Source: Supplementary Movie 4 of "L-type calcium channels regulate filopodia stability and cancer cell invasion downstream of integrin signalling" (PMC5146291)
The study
The authors study filopodia (thin, actin-rich, finger-like protrusions) in cultured human breast cancer cells, MDA-MB-231, and test what calcium and calcium channel-blocking drugs do to them.

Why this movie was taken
It is the solvent control (DMSO, no drug) for matching movies of drug-treated cells. The treatment is not printed in the frames; it comes from the caption and file order. Cells transiently express MYO10 with a red tag (label "MYO10-RFP"; the caption says mCherry) and the calcium probe GCaMP6s (brighter when calcium rises). MYO10 is a motor protein that induces filopodia and marks their tips as spots; inactive MYO10 can also lie in the cytosol or on vesicles inside the cell. Cells sit on fibronectin. TIRF imaging, 100x objective, shows only the layer next to the glass. Left: MYO10, grey. Middle: calcium probe, grey. Right: merge, MYO10 red, calcium probe green. One picture every 5 s; printed clock 0 to 675 s. Scale bar 20 µm.

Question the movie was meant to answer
In control cells, how do MYO10 spots at filopodia behave over time (position, movement, how long each lasts), and what is the calcium probe signal at them?

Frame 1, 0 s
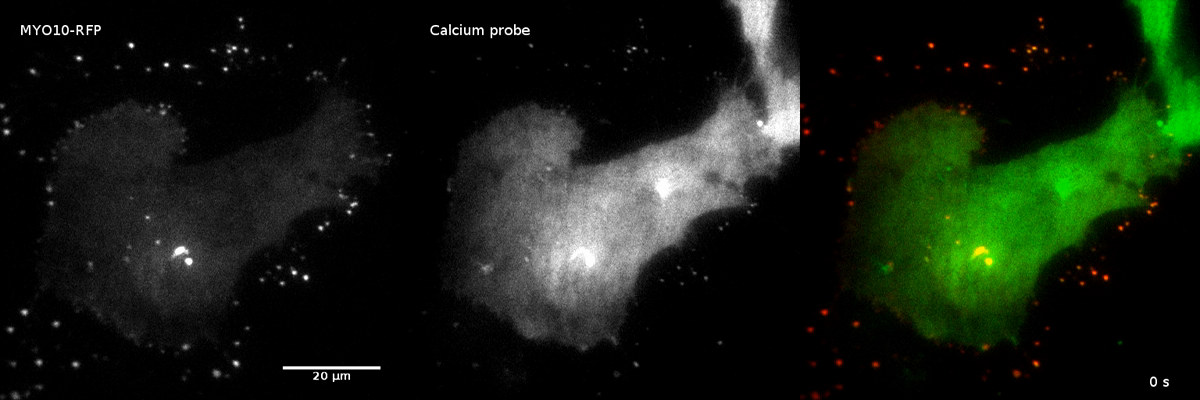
A breast cancer cell lies spread on fibronectin, ringed by MYO10 spots that probably mark the tips of filopodia, thin protrusions built on parallel actin bundles. From other work, MYO10 walks toward the growing actin ends, gathers at the tip and tethers integrins there so that talin can activate them (PMC8456781), helping the filopodium grip the matrix. Calcium entering through membrane channels could tune that adhesion and tip turnover. This solvent control sets the baseline: how long tips persist, how they move, and whether calcium rises at them.

MYO10 is already concentrated in many spots, some along the cell margin and others about 5 to 20 µm beyond it. The shafts are mostly too faint to see, so the most distant spots could be remnants or belong to other cells; a faint patch of probe lies among the lower-left group. The dim MYO10 across the body is probably a cytosolic, inactive pool, while the bright cluster inside may be vesicles or aggregates, since it is also bright in the probe channel.

GCaMP6s fills the body, and small probe spots appear at several outlying MYO10 positions. Similarly bright MYO10 spots differ widely in probe signal, so fixed bleed-through cannot explain all of it; probe-filled cytoplasm or locally raised calcium could. The neighbour, bright for GCaMP6s but with little visible MYO10, may simply express more probe. Movement and lifetime remain unknown.

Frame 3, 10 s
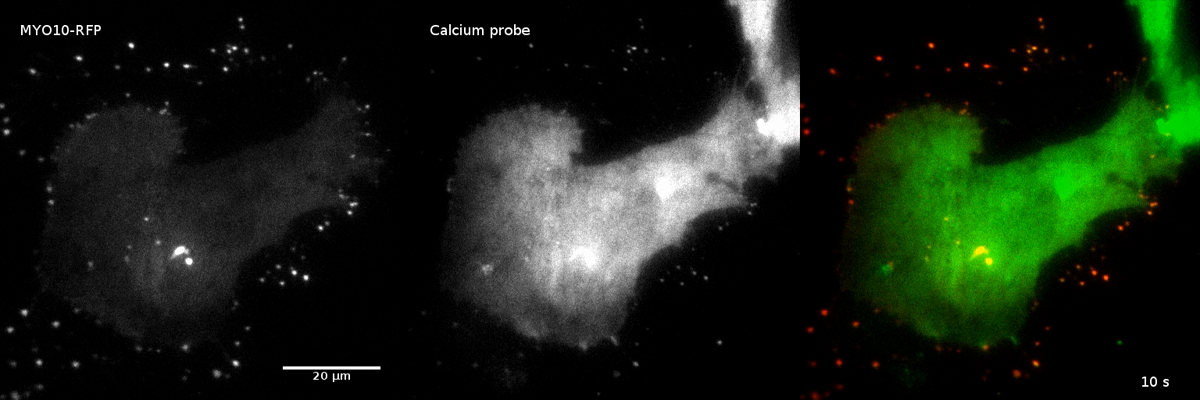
Calcium is rising in the cytosol of the main cell, most sharply in its upper lobe. From 0 to 5 s GCaMP6s brightens modestly everywhere, including the neighbour; from 5 to 10 s the lobe jumps by roughly a quarter to a third while the arm barely changes. The lobe's MYO10 and outline do not rise to match, which argues against the membrane simply settling closer to the glass. Because the first step is shared by both cells, part of it may reflect the start of illumination or focusing; the second, confined step is better explained by a local calcium transient. Store release and channel entry would both fit, and nothing here shows a signal passing between the cells.

The filopodial tips give no clear response of their own. Nearly all MYO10 spots hold their positions, as expected if tips are anchored to fibronectin, although 10 s is too short to measure lifetime. Probe spots at outlying tips gain only about 10% over the 10 s, part of the shared first step. Thin probe-filled shafts near the contact become easier to see, showing that GCaMP6s enters at least some protrusions.

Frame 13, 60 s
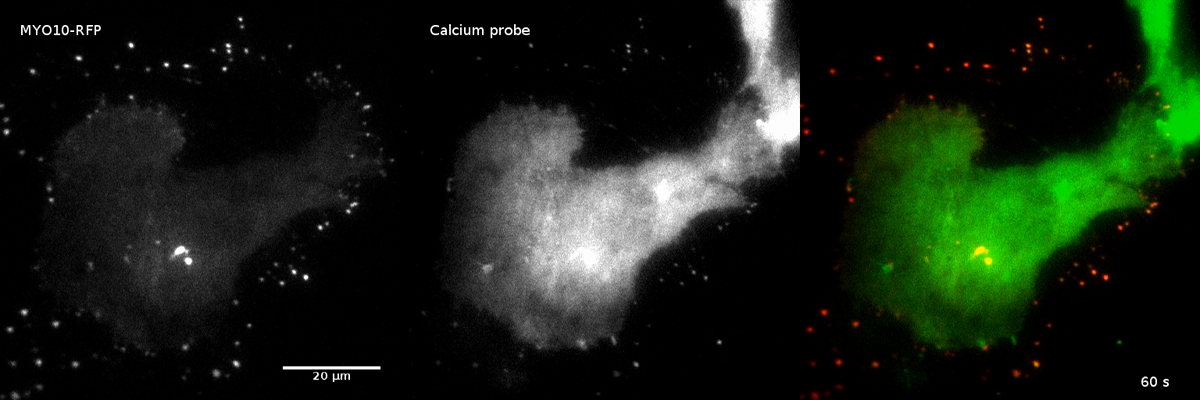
The arm linking the cell to its neighbour is pulling back along one side. From about 20 s its concave upper margin recedes, by 2 to 3.5 µm at 60 s, and turns from crisp to soft, so the membrane may be lifting off the glass as well as retracting; TIRF cannot fully separate the two. A thin, probe-filled shaft becomes visible in the vacated gap, probably a retraction fibre or a filopodium uncovered as cytoplasm withdrew.

Calcium acts locally and briefly. The upper lobe's rise is already gone by 15 s, and at 25 s the left half of the body brightens by about a fifth for one or two pictures, without a matching MYO10 change. The lobe at the contact fades as it thins, so that loss need not mean falling calcium. Neither transient lies at the receding margin, so calcium-activated myosin II contraction there remains only a guess.

The outlying MYO10 spots barely move and almost all persist for the full minute, even near the receding edge, as expected for matrix-anchored tips, though immobile remnants would look the same. Several new MYO10 spots appear around the contact and stay. Probe signals at established tips show no clear flashes. Small MYO10 puncta inside the body fade, probably vesicles leaving the TIRF layer.

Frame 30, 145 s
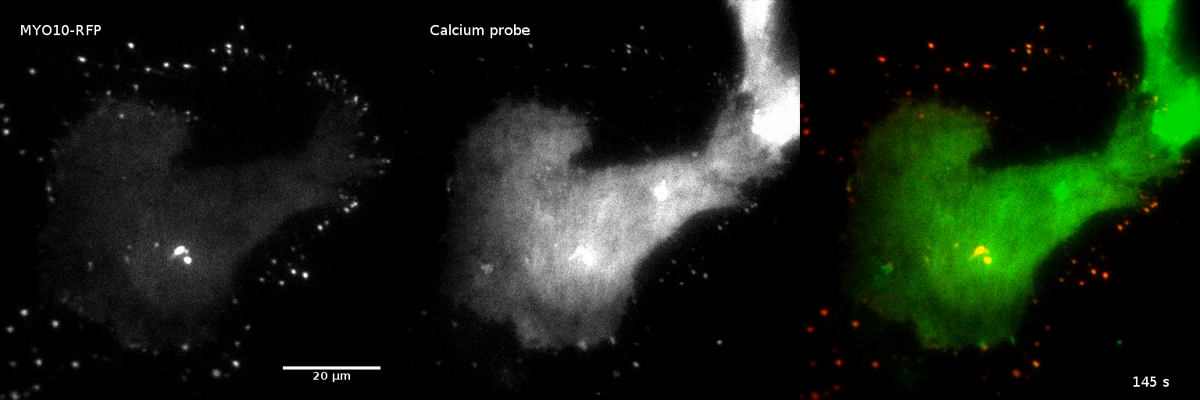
The cell is remodelling its edge between persistent MYO10 tips. The upper lobe advances about 1 to 1.5 µm toward the gap, while the pointed lower corner of the arm withdraws nearly 1 µm and the lower-left margin becomes notched. Nearby MYO10 spots stay put as that corner leaves, so they do not simply ride with the membrane. Most distant spots have now held position for at least 145 s, which fits integrin anchorage, though detached remnants remain possible. Around the contact MYO10 spots become more numerous, from about eight at the start to about fifteen, so new tips probably form or settle there.

The neighbour pushes its bright lobe a few micrometres over or against the arm's end, so protrusion there meets the main cell's thinning margin.

GCaMP6s reports further brief, regional rises without a matching change in diffuse MYO10: about 15% in the centre and lower body near 70 s, a little more in the left body and upper lobe at 120 s, and about 13% in the arm at 130 s. Their changing sites suggest separate local events, from stores or channels. Probe spots at the outlying tips do not visibly follow them, so they either handle calcium separately or report little of it. The edge retraction does not clearly track these events, which weakens the calcium–myosin guess.

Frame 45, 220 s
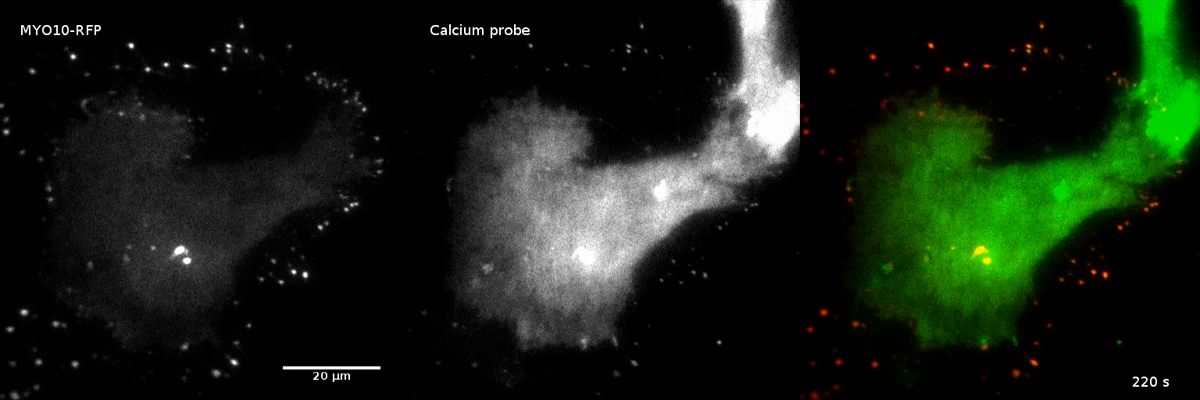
The main cell is reworking its margin locally while its outer MYO10 spots stay anchored. The upper lobe's smooth edge turns serrated from about 170 s and carries a short spike by 220 s, with MYO10 gathering in a small curved patch at its outer shoulder. This probably reflects actin-driven ruffling and new protrusions recruiting MYO10, though a folded edge settling onto the glass could look similar.

Toward the neighbour, a narrow dark seam becomes clearer beside the arm's pointed corner, and a dim patch near the contact enlarges as the surrounding edge grows ragged by 210 to 220 s. Membrane lifting or local withdrawal fits both better than a calcium drop, because bright probe remains right beside them. The neighbour's bright lobe keeps advancing toward the arm and sends out short spikes.

Most distant MYO10 spots have now lasted at least 220 s with little displacement, although one above the gap briefly swings toward its neighbour and back at 155 to 175 s, carrying its probe signal with it; such motion fits a live filopodium better than a remnant. Tip probe signals show no clear flashes. The body's GCaMP6s rises by about 15% in its left and central parts at 205 s and falls by 210 s, while the edge remodelling runs on continuously, so the two are not obviously linked.

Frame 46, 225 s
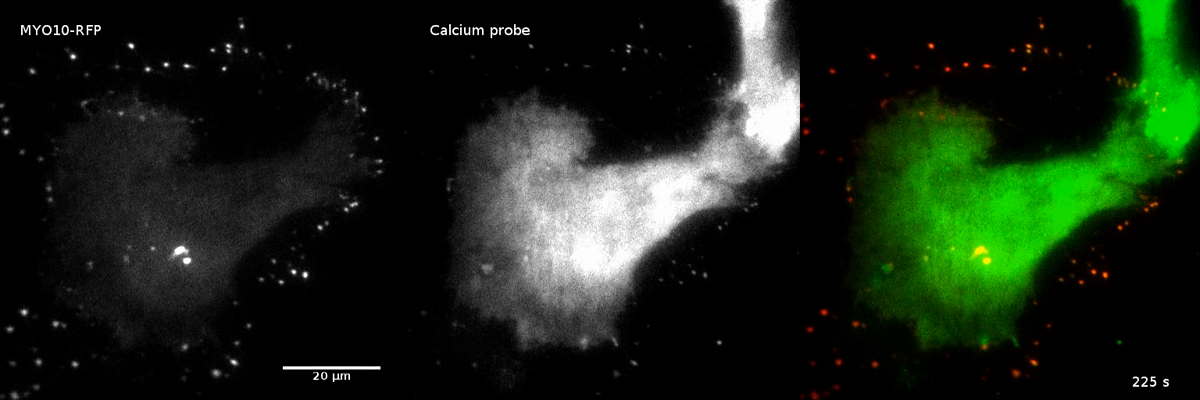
Calcium is rising sharply across the main cell, the broadest such event so far. Within one 5 s step GCaMP6s brightens by about a quarter in the centre and arm and, relative to their dimmer start, by a similar fraction in the left body and upper lobe; only the lower margin changes little. Diffuse MYO10 and the cell outline barely change, which argues against the cell settling onto the glass. The near-simultaneous spread suggests regenerative release, probably IP3 receptors on the ER amplifying one another, but channel entry is also possible and the sampling is too coarse to show an origin. The compact bright patch in the arm, without a MYO10 counterpart, has been there since the first frame, so it does not mark where this wave began. The neighbour's less saturated stalk brightens hardly at all, so the event probably belongs to the main cell.

The outlying MYO10 spots hold position, and their probe spots do not brighten on average, even just outside the arm. Their faint signal therefore does not report this calcium rise. Probe signal is not proportional to MYO10 from spot to spot, so simple bleed-through is not the whole answer; tips isolated from the cytosol, saturated probe or detached remnants remain possible.

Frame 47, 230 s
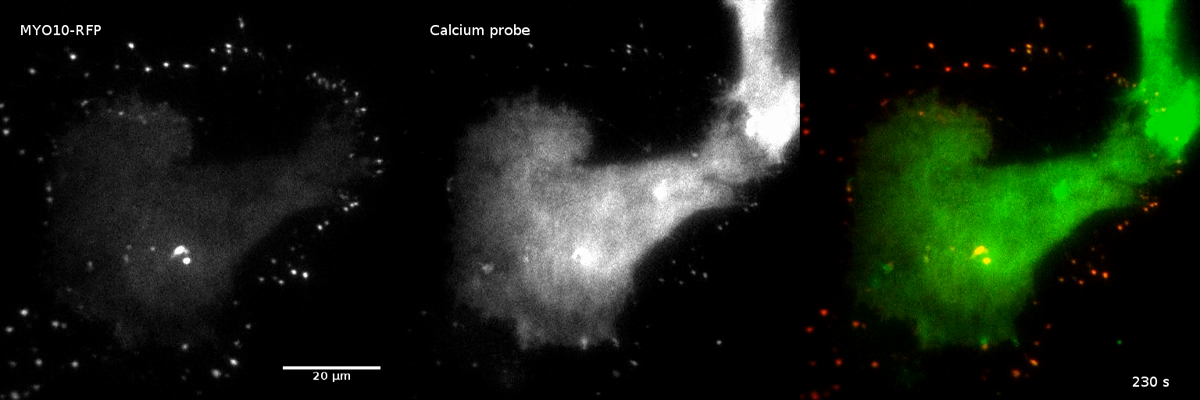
The calcium rise is already collapsing, so this was a brief transient rather than a sustained elevation. Within one 5 s step GCaMP6s falls close to its earlier level in the centre, arm, left body and upper lobe together. MYO10 and the outline stay nearly the same, so calcium clearance explains the fall better than the cell lifting off the glass. Pumps returning calcium to the ER (SERCA) or expelling it (PMCA) probably act here, with diffusion flattening what remains. A return this fast means the true rise may have peaked and begun to decay between pictures.

Two compact patches stay bright, as they have since the movie began. The arm patch has no MYO10 partner and is most simply a probe-rich structure, since it outlives every transient. The central patch overlaps the MYO10 cluster, so some of its signal may be bleed-through or trapped probe.

The outlying MYO10 spots and their probe signals stay steady through both rise and fall, so no delayed tip response appears within 5 s.

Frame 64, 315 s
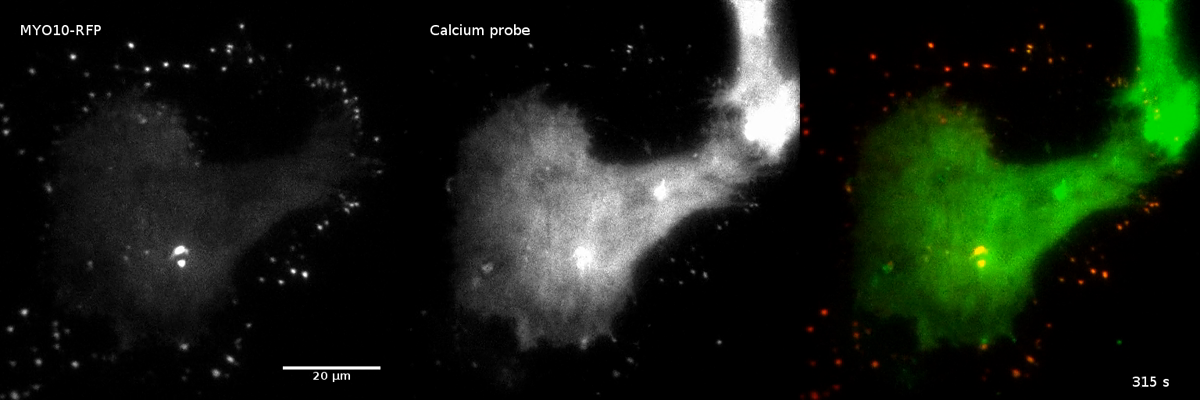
The cell keeps reshaping its edge beneath a field of mostly anchored MYO10 spots. The notch between the upper lobe and the arm fills in by roughly 2 µm, so the lobe loses its overhanging bulge and its side facing the gap becomes straighter and finely toothed from about 245 to 270 s. MYO10 spots now dot this edge, which fits new short filopodia whose tips recruit the motor. Farther along, the arm's upper margin softens but moves less than 0.5 µm. At the contact, the neighbour shows a clearer fringe of GCaMP6s-filled spikes, probably actin-based protrusions.

GCaMP6s shows no second large rise, only slight fading and mottling. The compact arm patch stays bright in place, as expected of a probe-rich structure.

Most outlying MYO10 spots have now persisted for 315 s with steady, faint probe signals, but not all are fixed. A few disappear around 230 to 290 s, one in the group above the gap is replaced by a spot about 2 µm away, and one at the lower left gains satellite spots beside it. At the lower margin a probe-filled spike reaches out toward a distant MYO10 spot at about 255 s, so that spot probably belongs to a real filopodium. Stable anchorage needs no visible calcium flash.

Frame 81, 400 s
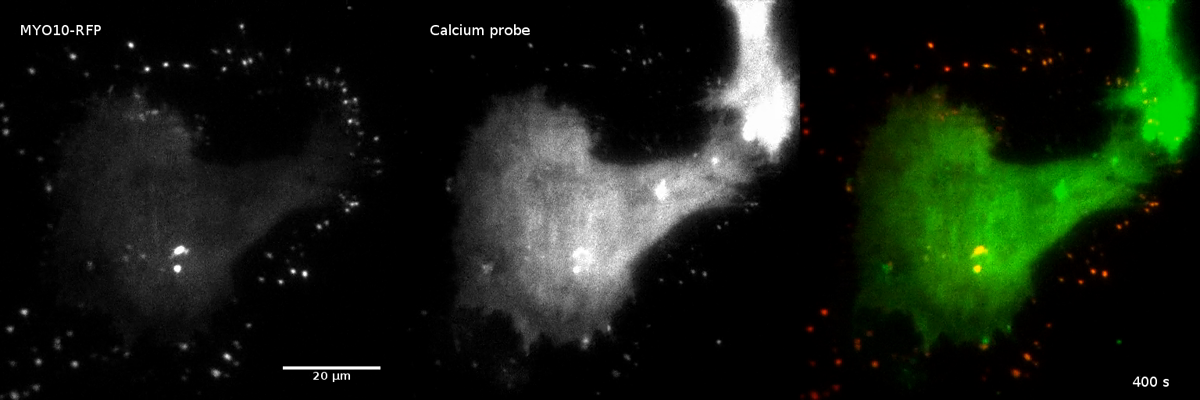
The cell goes on remodelling locally while most of its outer MYO10 spots, now followed for 400 s, stay anchored. The upper lobe advances a further 1 to 2 µm at its top and gap-facing side, and the MYO10 dots that lined that side become fewer or fainter while more gather just inside the lobe's top. Edge-associated tips therefore seem less stable than distant ones, as expected if young filopodia either fail or are overtaken by the lamella. Distant tips also turn over now and then: the lower-left spot that had gained satellites is replaced by them by about 345 s, and above the gap one tip travels to join another at 315 to 335 s, its probe signal moving with it.

Inside the body, two bright MYO10 structures separate by a further 1 µm or so, and the probe patch spreads into two lobes with them. That suits mobile vesicles or organelles with bleed-through or trapped probe, rather than a fixed calcium source.

At the contact, the neighbour's side spikes lengthen while its bright lobe stops advancing and, from about 360 s, begins to pull in its outer corner. Thin strands span dark openings in the thinning arm lobe, probably tethers left as membrane withdraws. A second compact probe spot sharpens nearby without an obvious MYO10 partner. GCaMP6s shows no second large transient in the body, and outlying tips show no clear flashes.

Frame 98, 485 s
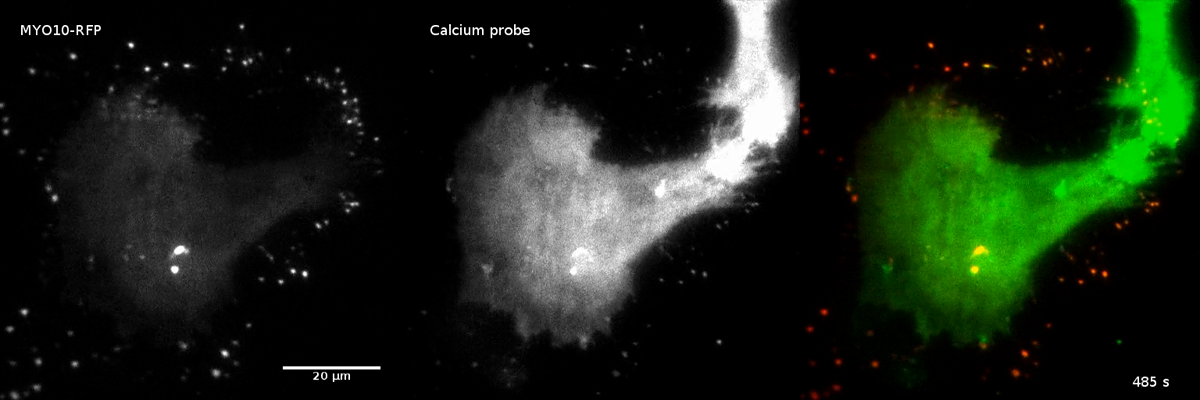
Calcium surges locally in the end of the arm, beside the neighbour. GCaMP6s there begins to rise in a small area at 480 s, then by 485 s saturates across about 8–9 µm and grades down along the arm's lower side toward the body, which brightens only slightly. Diffuse MYO10 and the outline barely change, arguing against the arm settling onto the glass. The neighbour does not slide over it: its bright lobe has been slowly shrinking since about 360 s, and a dim gap still separates the two.

Unlike the 225 s rise, this one centres on the contact end, perhaps through stretch-activated channels, local store release or a signal from the neighbour. In other cells, traction forces evoke comparably confined PIEZO1 calcium flickers (PMC6685976), so tension from the withdrawing neighbour is a plausible guess. The second compact spot lies within the surge, so a release site there is possible; the older arm patch lies outside it and changes little.

Thin strands and spikes around the arm's end brighten, so probe-filled protrusions can share the rise and are probably continuous with the arm. Nearby outlying MYO10 spots do not visibly respond, and most have now stayed put for at least 485 s. The lower-left margin continues to fade and withdraw.

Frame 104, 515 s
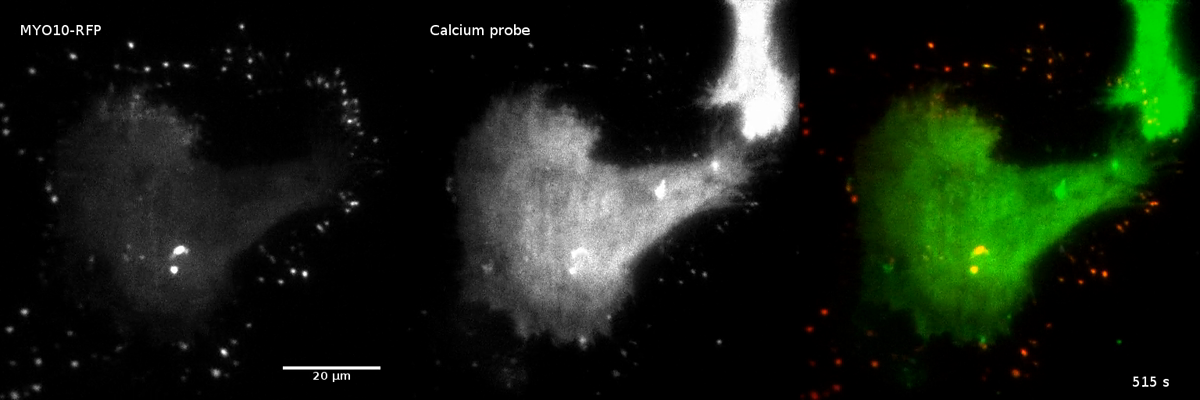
The arm clears its local calcium surge while the neighbour begins to pull away faster. GCaMP6s stays saturated at the contact end through 490 s and collapses there by 495 s, while the middle of the arm is just reaching its own small peak of about 9%; both are near their earlier level by 500 s. The late, weak rise up the arm and an increase of about 10% in the body at 490 to 495 s fit calcium diffusing inward and being taken up, with pumps removing the rest, rather than a regenerating wave.

The second compact probe spot outlasts the surge, as the older arm patch did, so its persistence alone does not mark an active release site. The strands and fringe around the arm's end dim with it, which suggests their cytoplasm is continuous with the arm.

Between 495 and 515 s the neighbour's outer corner retracts by about 2 to 4 µm, several times faster than before the surge. Its earlier slow withdrawal shows the calcium did not start this; loss of grip at the contact could drive both. The arm itself does not retract abruptly in these 20 s. Nearby MYO10 spots neither move nor vanish, and most distant ones have now lasted 515 s, so the surge did not visibly destabilise tips.

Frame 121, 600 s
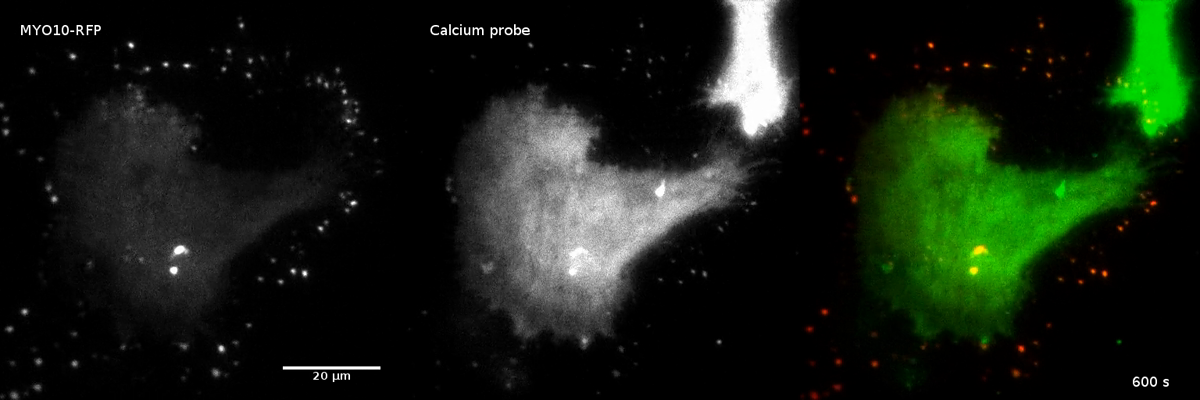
Both cells are loosening their hold at the contact. The neighbour's bright lobe shrinks to about half its area between 515 and 600 s, leaving a narrow point, and the arm's contact-side lobe fades gradually, so the dark gap widens. Cytoplasm draining back or membrane lifting from the glass would fit. Several GCaMP6s-filled spikes remain at the arm's end and stand out more clearly, probably retraction fibres or filopodia still gripping fibronectin. Along the lower-left margin, the same slow thinning continues.

Calcium in the arm's end stays mostly near its sinking baseline, but small, brief rises appear there around 535 and 570 s. The second compact probe spot flares with both, dims between and is nearly gone by 600 s, whereas the older arm patch persists. Flaring with its surroundings suggests that the spot either senses or supplies these rises; its final loss within the thinning lobe fits a structure leaving the TIRF layer. Both readings remain guesses.

The body shows no second large transient. Most distant MYO10 spots have now held position for 600 s without clear calcium flashes, even beside the withdrawing arm and neighbour. That fits anchored tips, but detached remnants could persist equally well.

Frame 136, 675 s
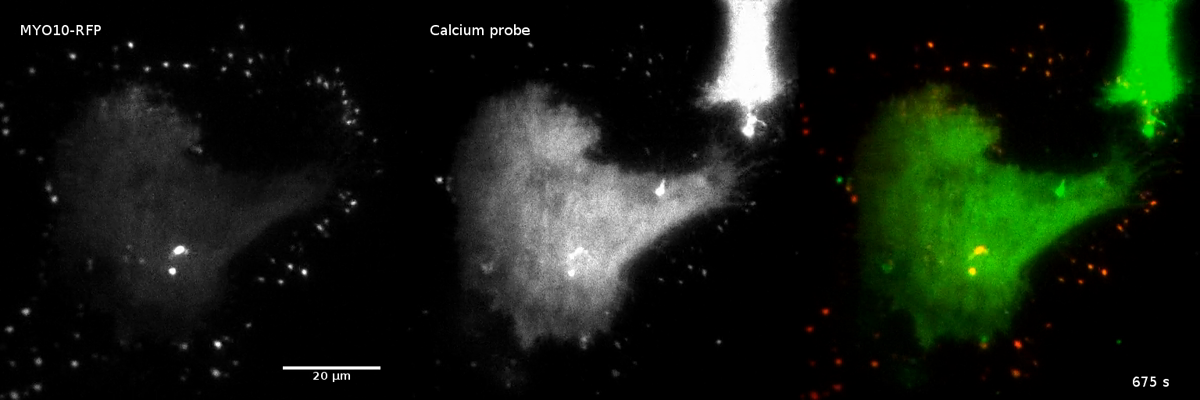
The neighbour is completing its withdrawal from the contact. Its shrunken pointed end narrows again after about 615 s, and by 675 s only a thin neck, a bright knob and fine branches remain below the broader edge. Its membrane probably detaches between persistent adhesions, leaving cytoplasm-filled retraction fibres. The probe is too bright here to tell whether calcium accompanies this. MYO10 spots around the retreating end largely hold their places, so they do not travel with its cytoplasm.

The main cell's arm end thins further. Its GCaMP6s makes two small local rises of about 10%, in the arm near 655 s and in the upper lobe near 665 s, but no second cell-wide event. A bright probe spot beside the left margin is strong only in the last picture; a similar one flashed for a single picture a few micrometres away at 585 s. A drifting particle or vesicle explains both better than calcium release at a tip.

About 70% of the distant MYO10 spots present at the start have stayed within roughly 1 µm for all 675 s, so their lifetimes are lower bounds; the others vanished, moved or flickered. The faint, steady probe signal of the survivors fits tips without frequent, large calcium flashes, though isolation from cytosolic calcium and detachment remain unresolved.

